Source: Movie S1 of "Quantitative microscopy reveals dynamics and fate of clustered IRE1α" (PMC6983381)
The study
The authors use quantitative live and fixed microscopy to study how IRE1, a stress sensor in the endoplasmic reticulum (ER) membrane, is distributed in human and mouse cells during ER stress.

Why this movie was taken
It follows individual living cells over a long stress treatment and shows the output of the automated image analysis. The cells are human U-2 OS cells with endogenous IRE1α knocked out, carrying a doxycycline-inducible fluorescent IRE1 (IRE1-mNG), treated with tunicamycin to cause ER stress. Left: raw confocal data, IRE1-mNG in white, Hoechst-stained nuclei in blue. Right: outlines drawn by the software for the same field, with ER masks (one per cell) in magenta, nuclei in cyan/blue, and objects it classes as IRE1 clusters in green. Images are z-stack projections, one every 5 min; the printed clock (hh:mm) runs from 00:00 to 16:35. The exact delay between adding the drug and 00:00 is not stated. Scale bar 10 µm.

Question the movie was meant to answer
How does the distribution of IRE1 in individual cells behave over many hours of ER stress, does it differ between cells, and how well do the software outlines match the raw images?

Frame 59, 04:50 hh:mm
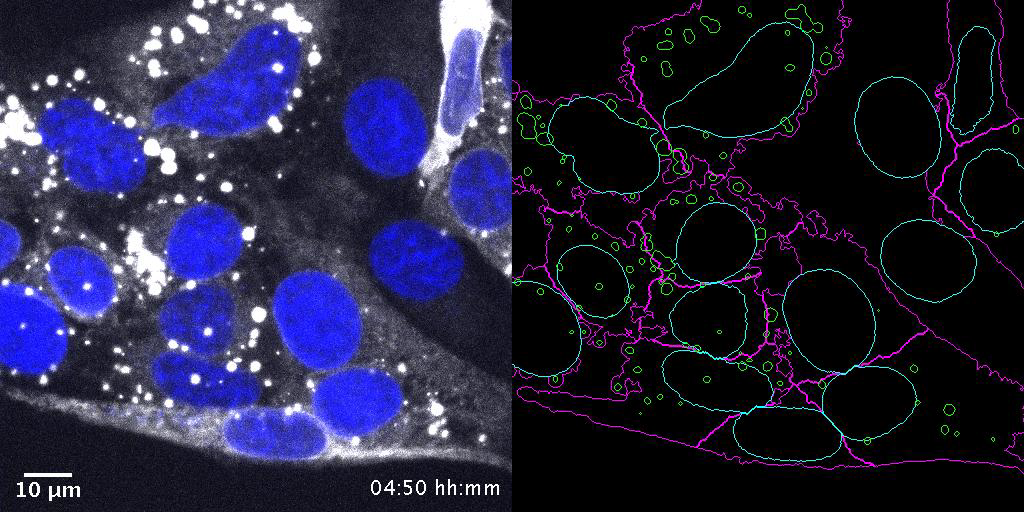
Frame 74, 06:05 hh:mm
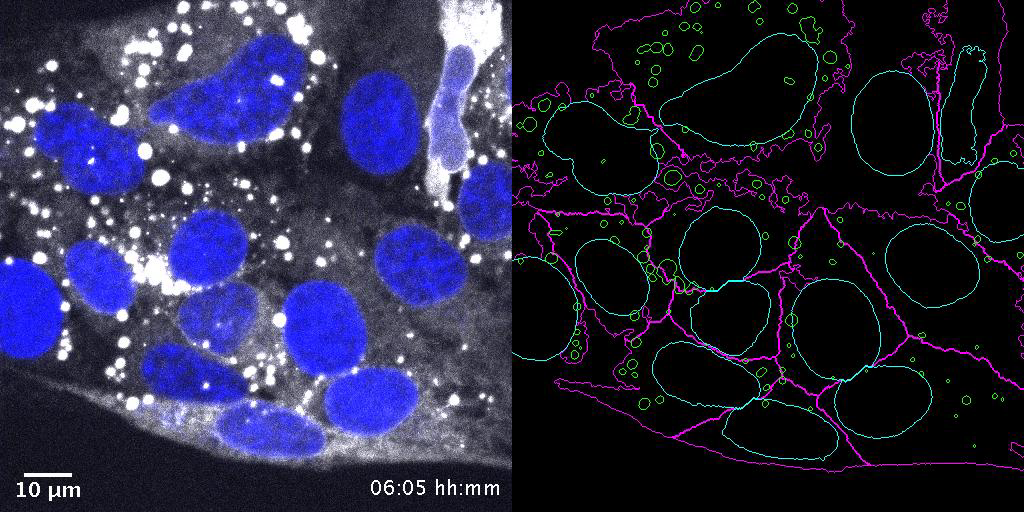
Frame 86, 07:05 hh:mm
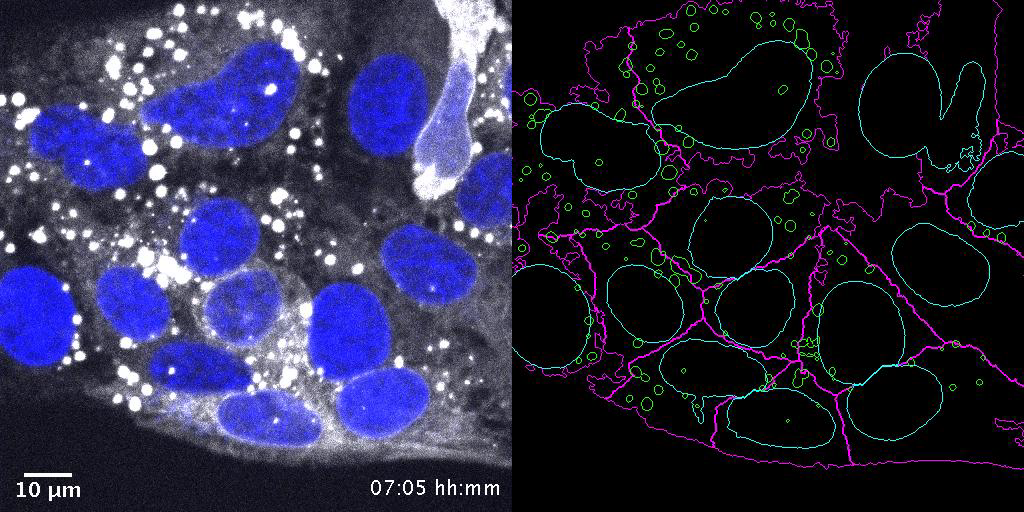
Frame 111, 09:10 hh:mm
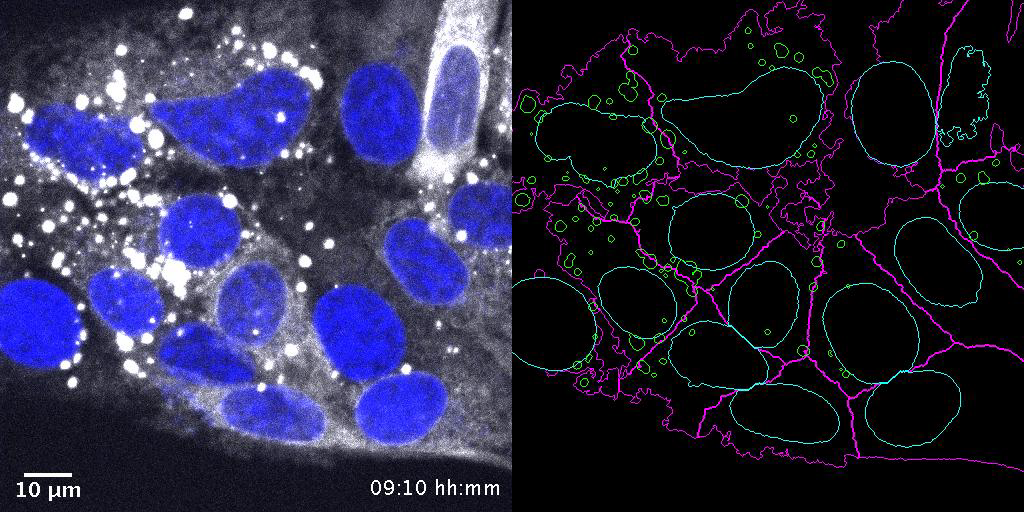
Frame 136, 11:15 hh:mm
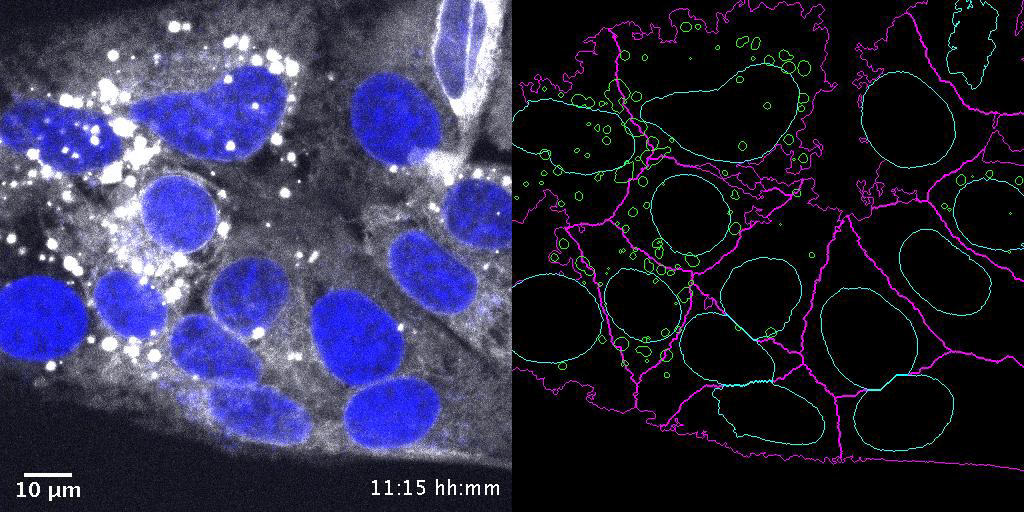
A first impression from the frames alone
Cluster loss coincides with ER brightening, nuclear rounding and cell compaction in cells hours apart. Frames: in the cell below, haze builds, the nucleus rounds and clusters dwindle; about four hours later the central cell repeats the sequence and ends essentially cluster-free. The bent-nucleus cell stays spread and keeps clusters longest. Inference: dispersal may be linked to a change of cell shape, tension or ER packing, or all may follow from a shared late stress state. In the lower cell the haze later fades, so compaction can reverse. The notes treat compaction mainly as a confounder; the repeated order suggests a possible coupling.

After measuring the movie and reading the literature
Cluster loss does not need cell compaction
In one field of stressed human cells, eight cells lost their clumps of the stress sensor IRE1 and all eight grew brighter in the rest of the sensor's membrane, but only one of them clearly shrank its nucleus and pulled inward, mostly after its clumps were already half gone.

The idea under test is that IRE1 clusters disperse as cells compact, nuclei round and the ER brightens. First, what could not be tested: whole-cell area and height, a second ER marker, and blocking contraction. Cause is therefore untested; what follows is timing in one field, plus one cell in Movie S3.

Brightening with cluster loss is real. Eight cells lose their clusters by the authors' own outlines, and all eight become brighter in the diffuse ER. In the central cell the signal rises from 64 to 148 by half-loss; its left-edge neighbour does the same at the same frame. The haze in the cell below fades after its peak, as reported, but later returns. Late frames show bare ER, so clusters are not merely hidden.

Compaction does not generalise. From five hours before half-loss until 15% of cluster area is left, the nucleus shrinks by more than 10% in one of seven cells with a baseline, the central one, and in none by the software's nuclear outlines. The central cell's border pulls away around half-loss and mostly contracts later. The bottom-right cell loses its clusters while its nucleus grows 28%. In Movie S3 a cell dissolves every cluster within about an hour while remaining a spindle with an oval nucleus; it narrows by about 20% briefly, then widens.

Rounding is mixed. Nuclei become rounder in three of seven cells and more elongated in two. That partly favours the first reader, but the central and left-edge nuclei are not among the three, one of the three is cut by the image edge, and another is the bottom-right cell whose nucleus enlarges.

Brightening is not specific to dissolution. The bent-nucleus cell more than doubles its haze and keeps about 22 clusters, and a nearly cluster-free cell brightens almost fourfold. Haze leads cluster half-loss in six of eight cells but not in two; my earlier five-of-five count used hand-set windows. Expression, thickening and neighbouring haze cannot be separated here.

The paper reports asynchronous, rapid dissolution and return of IRE1 to the ER, in Figs. 3E and 6, and suggests a molecular switch. I found no shape analysis in the text and figures I examined, nor a paper making this link.

Conclusion: the true core is in the source paper. The proposed coupling rests on one compacting cell out of eight; a contribution in that cell remains possible.

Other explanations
1. Shape, tension or ER packing drives dissolution (first reader). About 7%. For: overlap in the central cell; rounding in 3 of 7. Against: shrinkage in at most 1 of 7; central contraction mostly after half-loss; bottom-right and S3 cells dissolve without sustained compaction. Untested: causation.

2. Shared late stress or pre-death state. About 30% for the central cell alone, compatible with the main explanation. For: nucleus shrinks about a third (5,234 -> 3,405 px). Against: no fragmentation or detachment by f200.

3. Imaging artefact: thickening raises projected haze and hides clusters. Under 10% for the loss (bare ER late); more likely for part of the brightening: signal over the central nucleus goes 45 -> 92 -> 65, and the paper's Fig. 2D pipeline uses average projections. Bright ER may also shift my nuclear edge: software outlines show less early shrinkage.

4. Brightening is only released cluster protein. Unlikely as sole source in S1: a near cluster-free cell brightens and the paper puts about 5% of IRE1 in clusters. In S3 brightening does follow dissolution closely.

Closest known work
Nearest: PMC6983381 (opened; source paper). Same: asynchronous dissolution and return of IRE1 to the ER. Left over: no test of nuclear or cell shape, which here comes out mostly negative in 8 cells; nothing new and positive is established.

PMC5449187 (passages opened): Sec61 association limits IRE1 clustering and attenuation; a molecular route, no shape link in those passages.

PMC9217131 (passages opened): large clusters only on overexpression; a caveat, no shape link in those passages.

Search results only, not opened: PMC9217129 (reversible small oligomers), PMC11480506 (lumenal disordered regions in clustering), PMC11665954 (PERK and focal-adhesion maturation under mechanical stress).

Eight searches returned no paper linking IRE1 cluster dissolution to compaction; the search covers titles and abstracts only.

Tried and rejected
- My first timing used hand-set windows for five cells and gave 5 of 5 haze leads. The uniform rule gives 6 of 8 and reverses the cell below, so the claim was narrowed.
- Saturation as the whole cause of cluster loss: rejected.
- Stage jumps: largest shifts about 4 px.
- White top-hat counts kept a false floor in bright ER; green outlines used instead.
- Failed runs: no output, wrong colour threshold giving zeros (a check cluster counts), crash with unusable nuclear outlines; replaced by checks.
- Whole-cell area in S1 not measured: overlapping cells, forced partitions.
- S3 outlines merged with neighbours (f66, f108, f112) ignored.

